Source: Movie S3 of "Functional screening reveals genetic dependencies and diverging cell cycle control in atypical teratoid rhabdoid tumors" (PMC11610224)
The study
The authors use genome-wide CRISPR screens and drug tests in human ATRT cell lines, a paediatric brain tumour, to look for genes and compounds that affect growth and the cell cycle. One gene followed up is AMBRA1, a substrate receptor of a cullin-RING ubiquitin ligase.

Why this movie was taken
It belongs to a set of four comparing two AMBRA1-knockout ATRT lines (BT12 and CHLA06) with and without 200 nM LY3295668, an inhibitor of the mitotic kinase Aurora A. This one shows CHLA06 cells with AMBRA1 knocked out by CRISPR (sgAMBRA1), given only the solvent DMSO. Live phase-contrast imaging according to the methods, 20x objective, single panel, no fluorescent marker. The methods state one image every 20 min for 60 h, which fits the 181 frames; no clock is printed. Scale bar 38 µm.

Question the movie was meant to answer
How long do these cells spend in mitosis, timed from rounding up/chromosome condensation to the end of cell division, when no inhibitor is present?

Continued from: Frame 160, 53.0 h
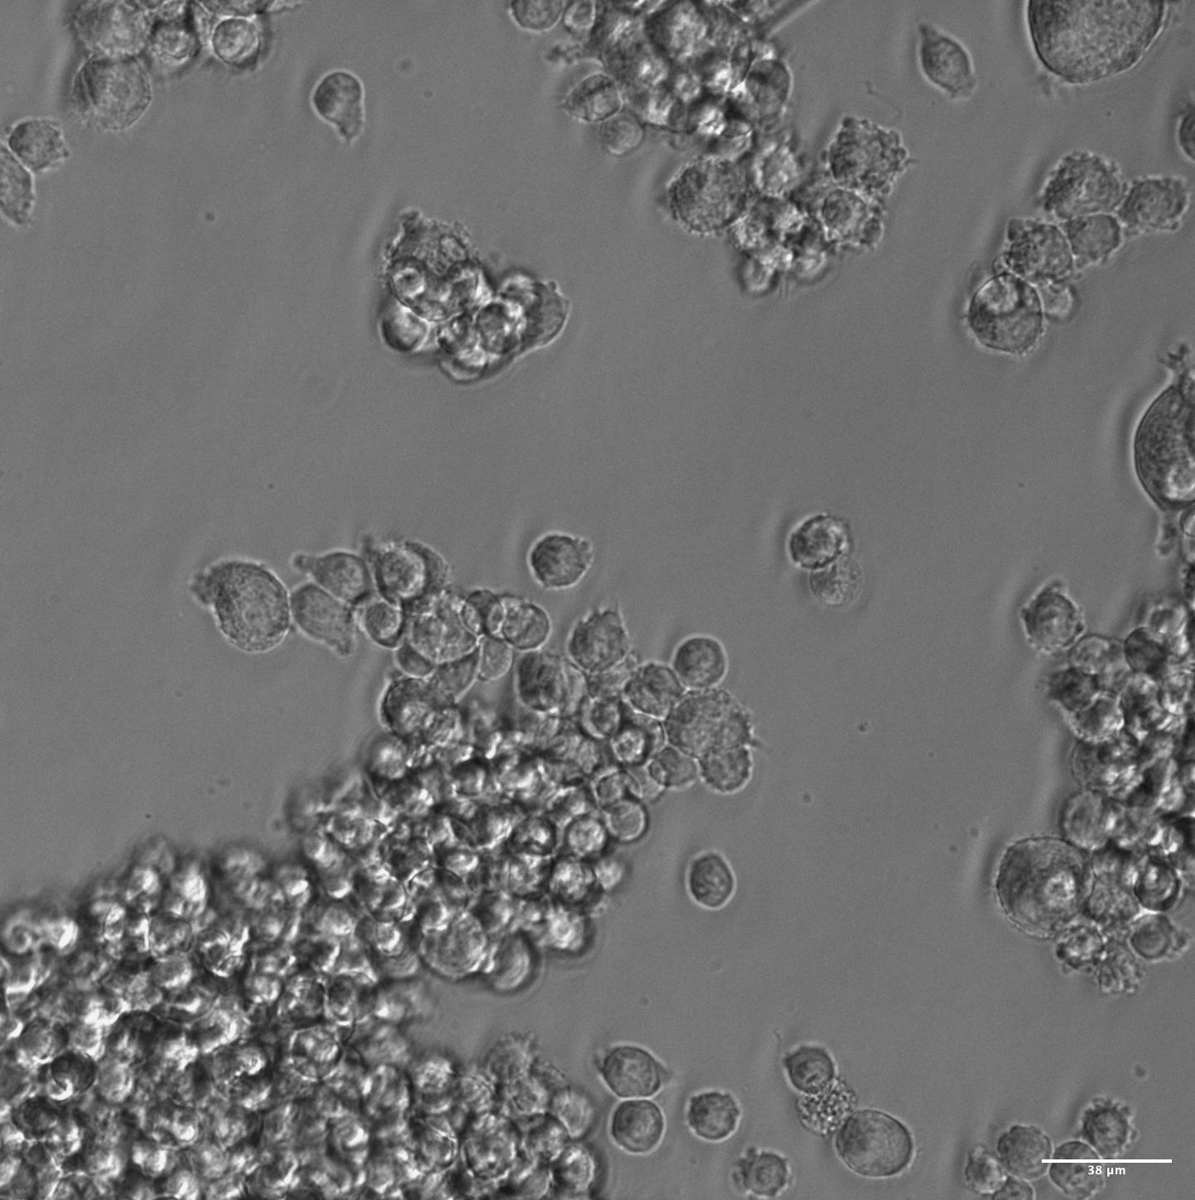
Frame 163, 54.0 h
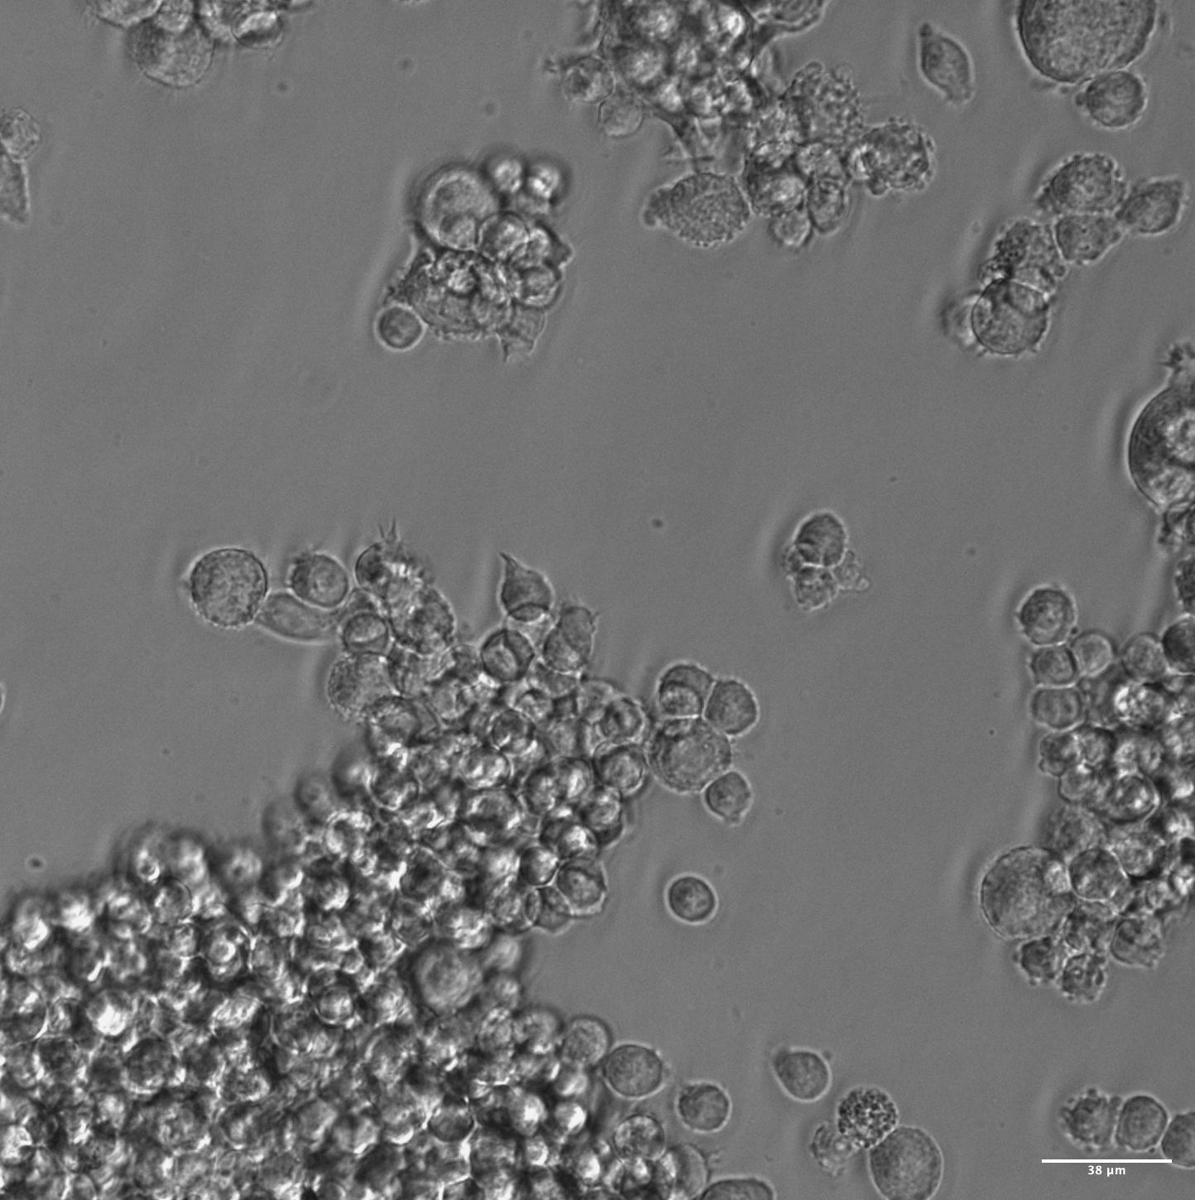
One member of the isolated trio probably divides in this interval, while the other knockout cells mostly remake contacts. One of its lower cells is smooth and round at 53.0 h, two members bleb by 53.3 h, and by 53.7-54.0 h about four outlines can be made out where there were three. In other cells, blebs form at the poles in anaphase [PMC8065111], so late mitosis fits this blebbing better than early death. The cells overlap, so neither entry nor exit can be timed closely.

The mound's two lower lobes close around a large cell and take in the pair at its edge. The loose cell above the mound touches it by 53.7 h and becomes pointed by 54.0 h. A 20 µm cell now beside the giant one probably came from the field edge, since the giant stays about 40 µm wide.

At the right-hand clump, a round body that seemed enclosed in a 28 µm cell lies at its margin by 54.0 h, favouring overlap over engulfment. The nine-cell rosette opens by 53.7 h to show a 23 µm cell and two small bright ones, more likely uncovered than newly divided.

The former migrating cell remains single 2.3 h after rounding, so that rounding was probably not mitotic. A lone 14 µm cell goes from oval to round, a weak entry candidate with no plate visible.

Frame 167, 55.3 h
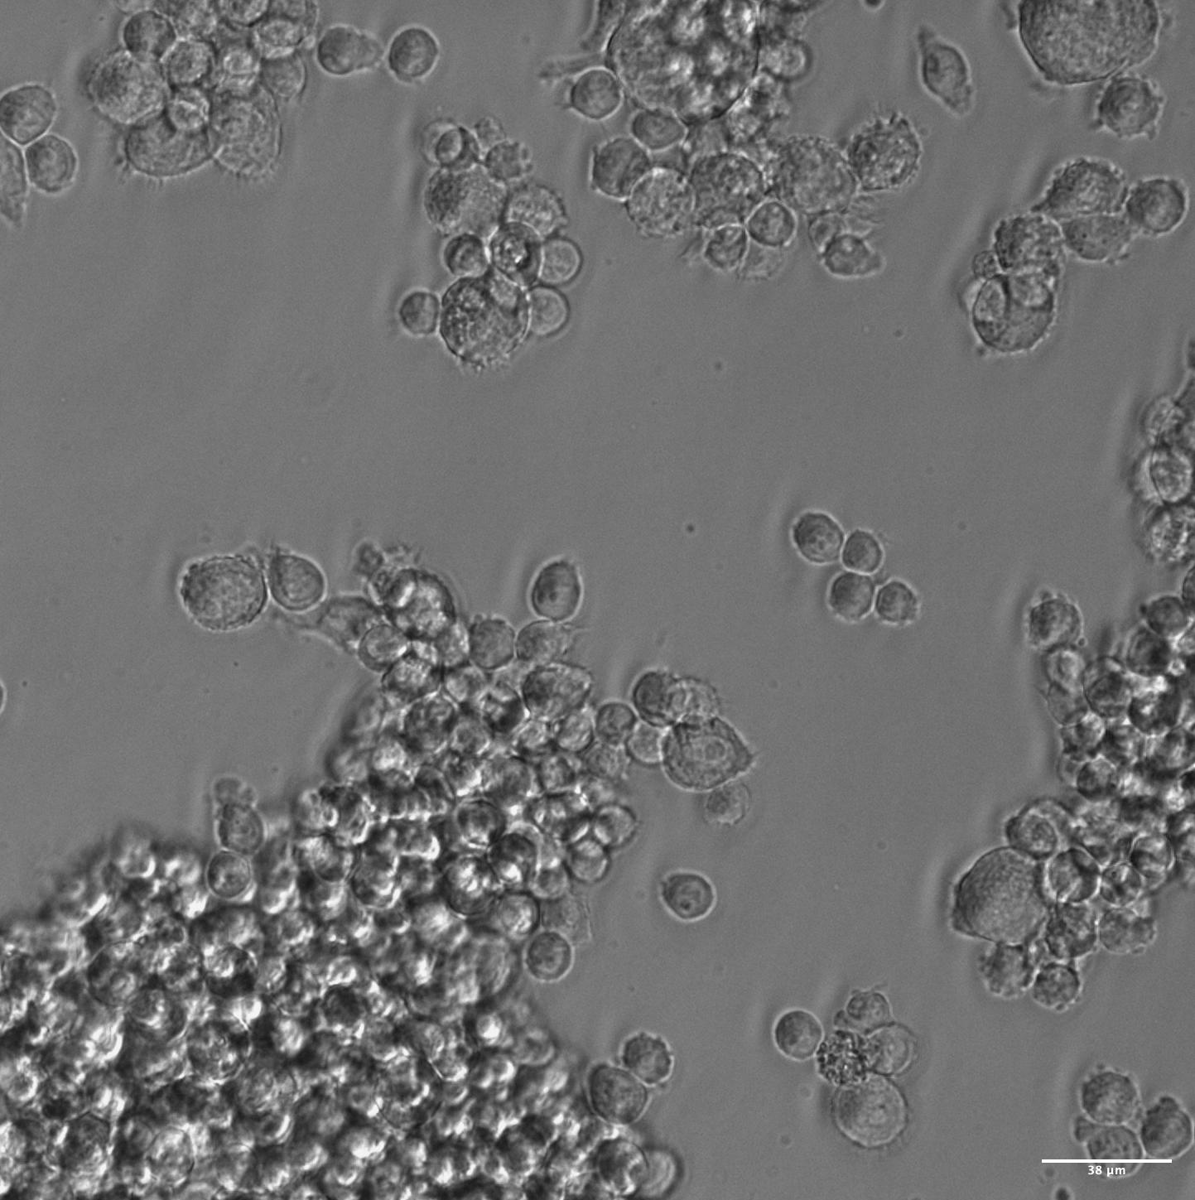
The probable division in the isolated group holds up here. About four blebbed outlines at 54.0 h bunch together at 54.3 h, then four smooth cells of about 12-15 µm stand apart from 54.7 h. Their combined volume roughly equals that of the three cells of 14-15 µm seen earlier, so one bipolar division fits, and the return to smooth, healthy outlines argues against death. A hidden fourth cell remains possible, and with no plate, furrow or entry resolved, no duration follows.

The lone 14 µm cell stays single for 1.3 h and shows a dark nucleolus-like spot, so interphase is likelier. The large cell at the mound's right edge flattens, becomes angular and reveals its nucleus, again interphase.

Elsewhere, the rosette and top-centre cluster loosen, exposing more cells. Two similar-sized cells beside the upper-left clump appear one after the other, which suggests detachment. A cell at the mound's upper margin becomes a stacked pair by 55.3 h; emergence fits as well as division.

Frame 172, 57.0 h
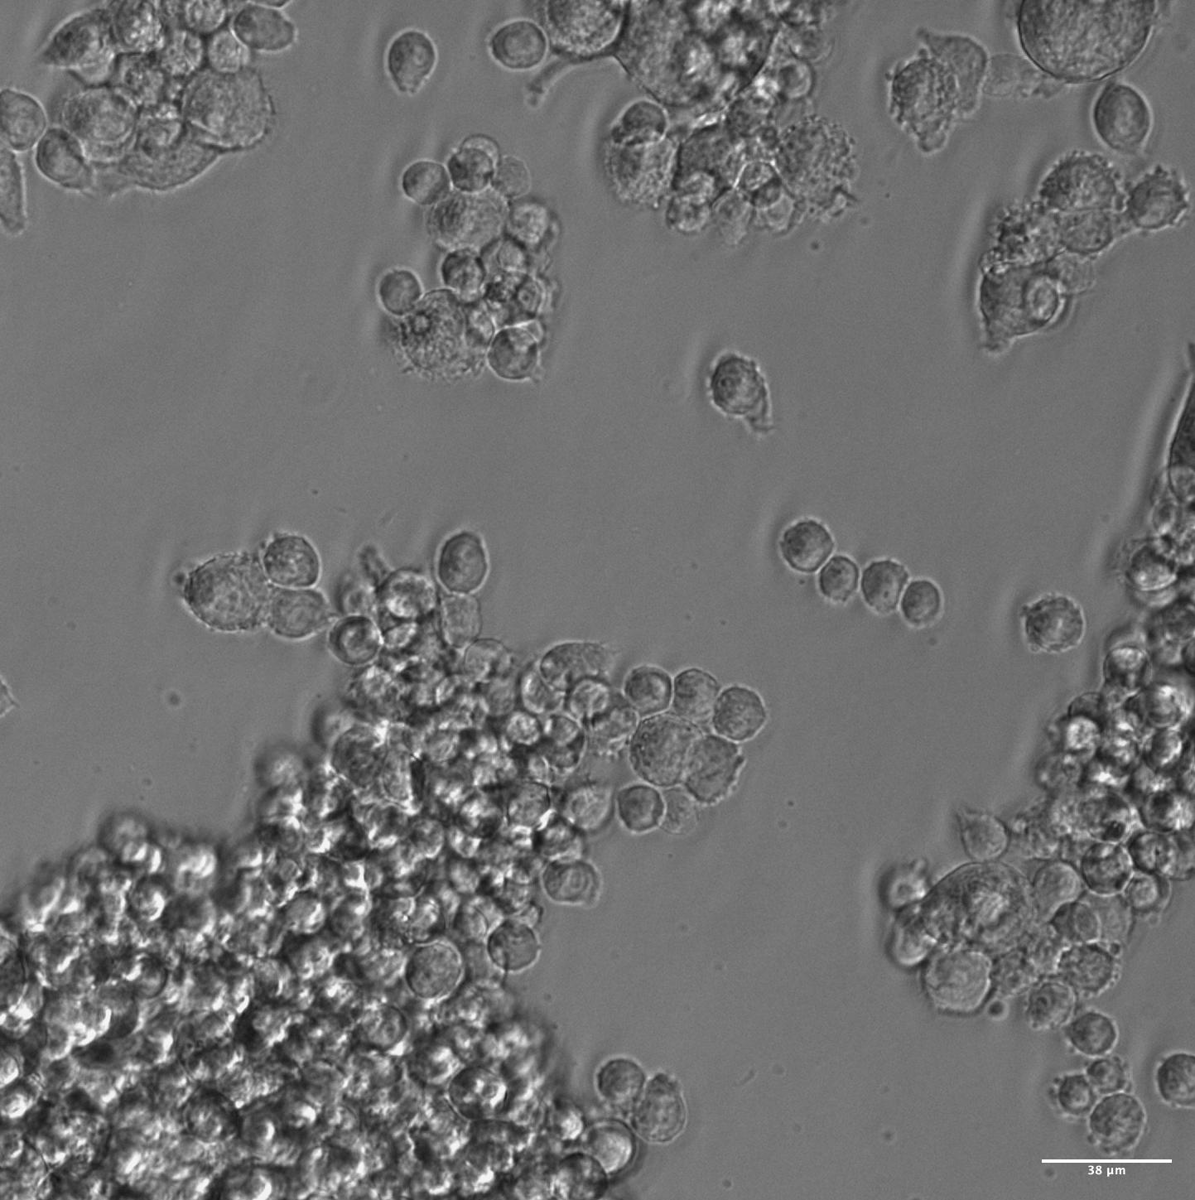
The knockout cells spend this interval detaching, crawling and re-attaching, with no new mitosis confirmed. The isolated group swings from a compact cluster into a single file of four cells of about 11-16 µm. None vanishes into its neighbours, so the earlier probable division holds, though its duration stays unknown.

Two candidates for mitosis weaken. The former migrating cell's group reaches the right-hand clump by 56.3 h, and its likely continuation there is still one large cell. The lone 14 µm cell remains single until it touches the mound's right edge at 56.7 h. That arrival can account for the rising count there, so I do not read a division.

A cell probably shed by the top-centre cluster is loose by 56.0 h, round at 56.7 h and tailed again by 57.0 h, so brief rounding again accompanies motility.

In the right-hand upper clump, a round body stays inside its large host as the host becomes angular. A vacuole or cell-in-cell engulfment is therefore more plausible than my earlier note allowed.

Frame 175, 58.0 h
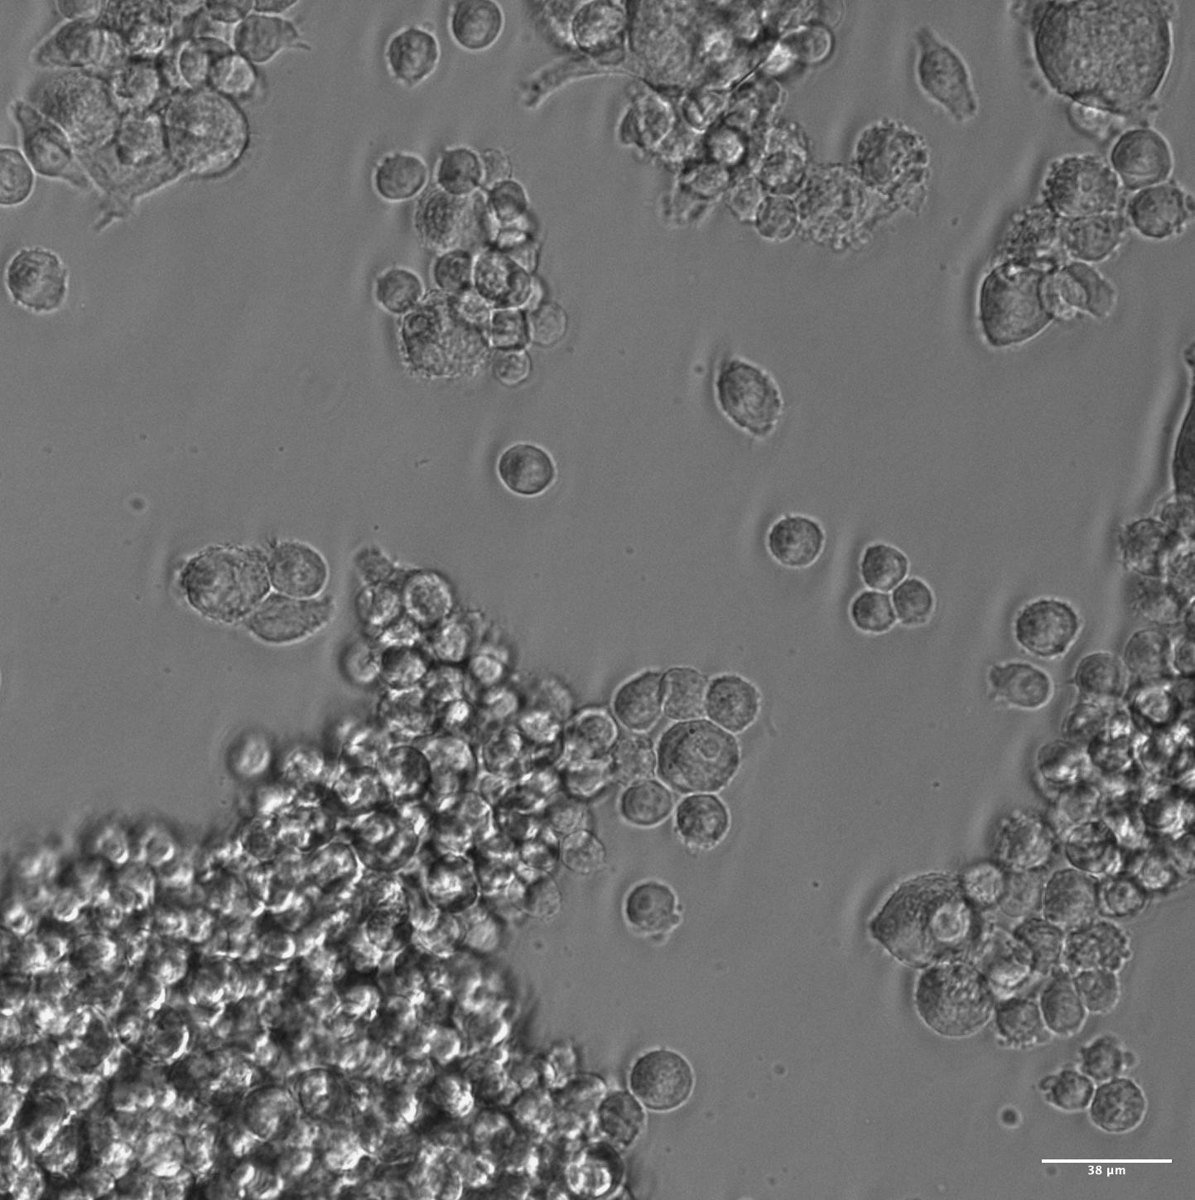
The knockout cells mostly loosen from aggregates and change neighbours in this hour, with no new mitosis confirmed. A cell at the mound's upper tip detaches by 57.3 h while still pear-shaped, then is round, about 16 µm across, by 57.7 h, so its rounding follows lost adhesion. Another leaves the mound's right edge, and one leaves the right-hand clump. The isolated group separates into one cell and a tight trio, keeping four members as expected if the earlier division was real.

The rosette at the mound's right edge keeps about seven cells; its large central cell, about 24 µm across, shows a nucleus, indicating interphase. Below the mound, a rough-edged cell becomes smooth and round at about 18 µm by 57.7-58.0 h. With no plate visible, it is only a weak mitotic-entry candidate.

In the upper right-hand clump, the body previously inside the large host now lies between it and a neighbour, so I withdraw my renewed preference for engulfment or a vacuole: overlap fits better.

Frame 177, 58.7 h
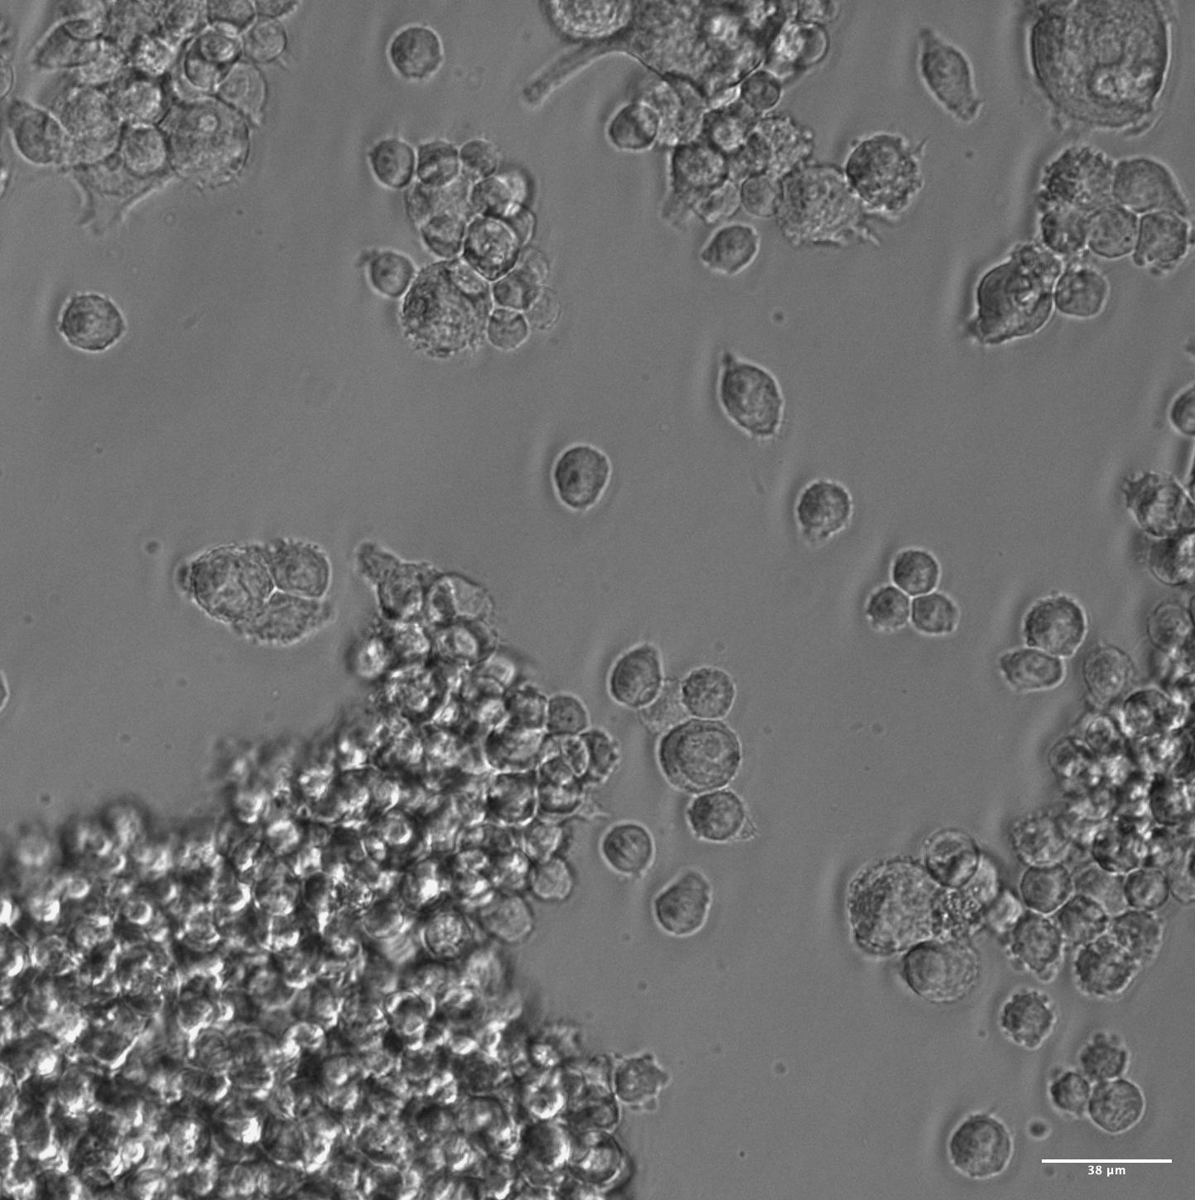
The knockout cells keep crawling and swapping contacts, and the interval's round cells lose that shape without dividing, so mitosis remains unconfirmed. The smooth 18 µm cell I flagged below the mound is probably the one that becomes ragged and elongated by 58.3 h, then spiky but single, which argues against mitotic entry. A similar round cell that appears at the bottom edge at 58.3 h more likely entered the field. The cell shed from the mound's tip grows a short tail by 58.3 h and is oval by 58.7 h, so its rounding accompanied motility.

Other apparent changes in number are rearrangements. Two cells near the right-hand clump, already present, come into contact by 58.3 h, while the rosette sheds one member and its large central cell still shows a nucleus. The isolated trio keeps three cells. A pale body below the giant cell now overlaps its lower part; uptake is possible, but overlap is simpler. No mitotic duration can be measured.

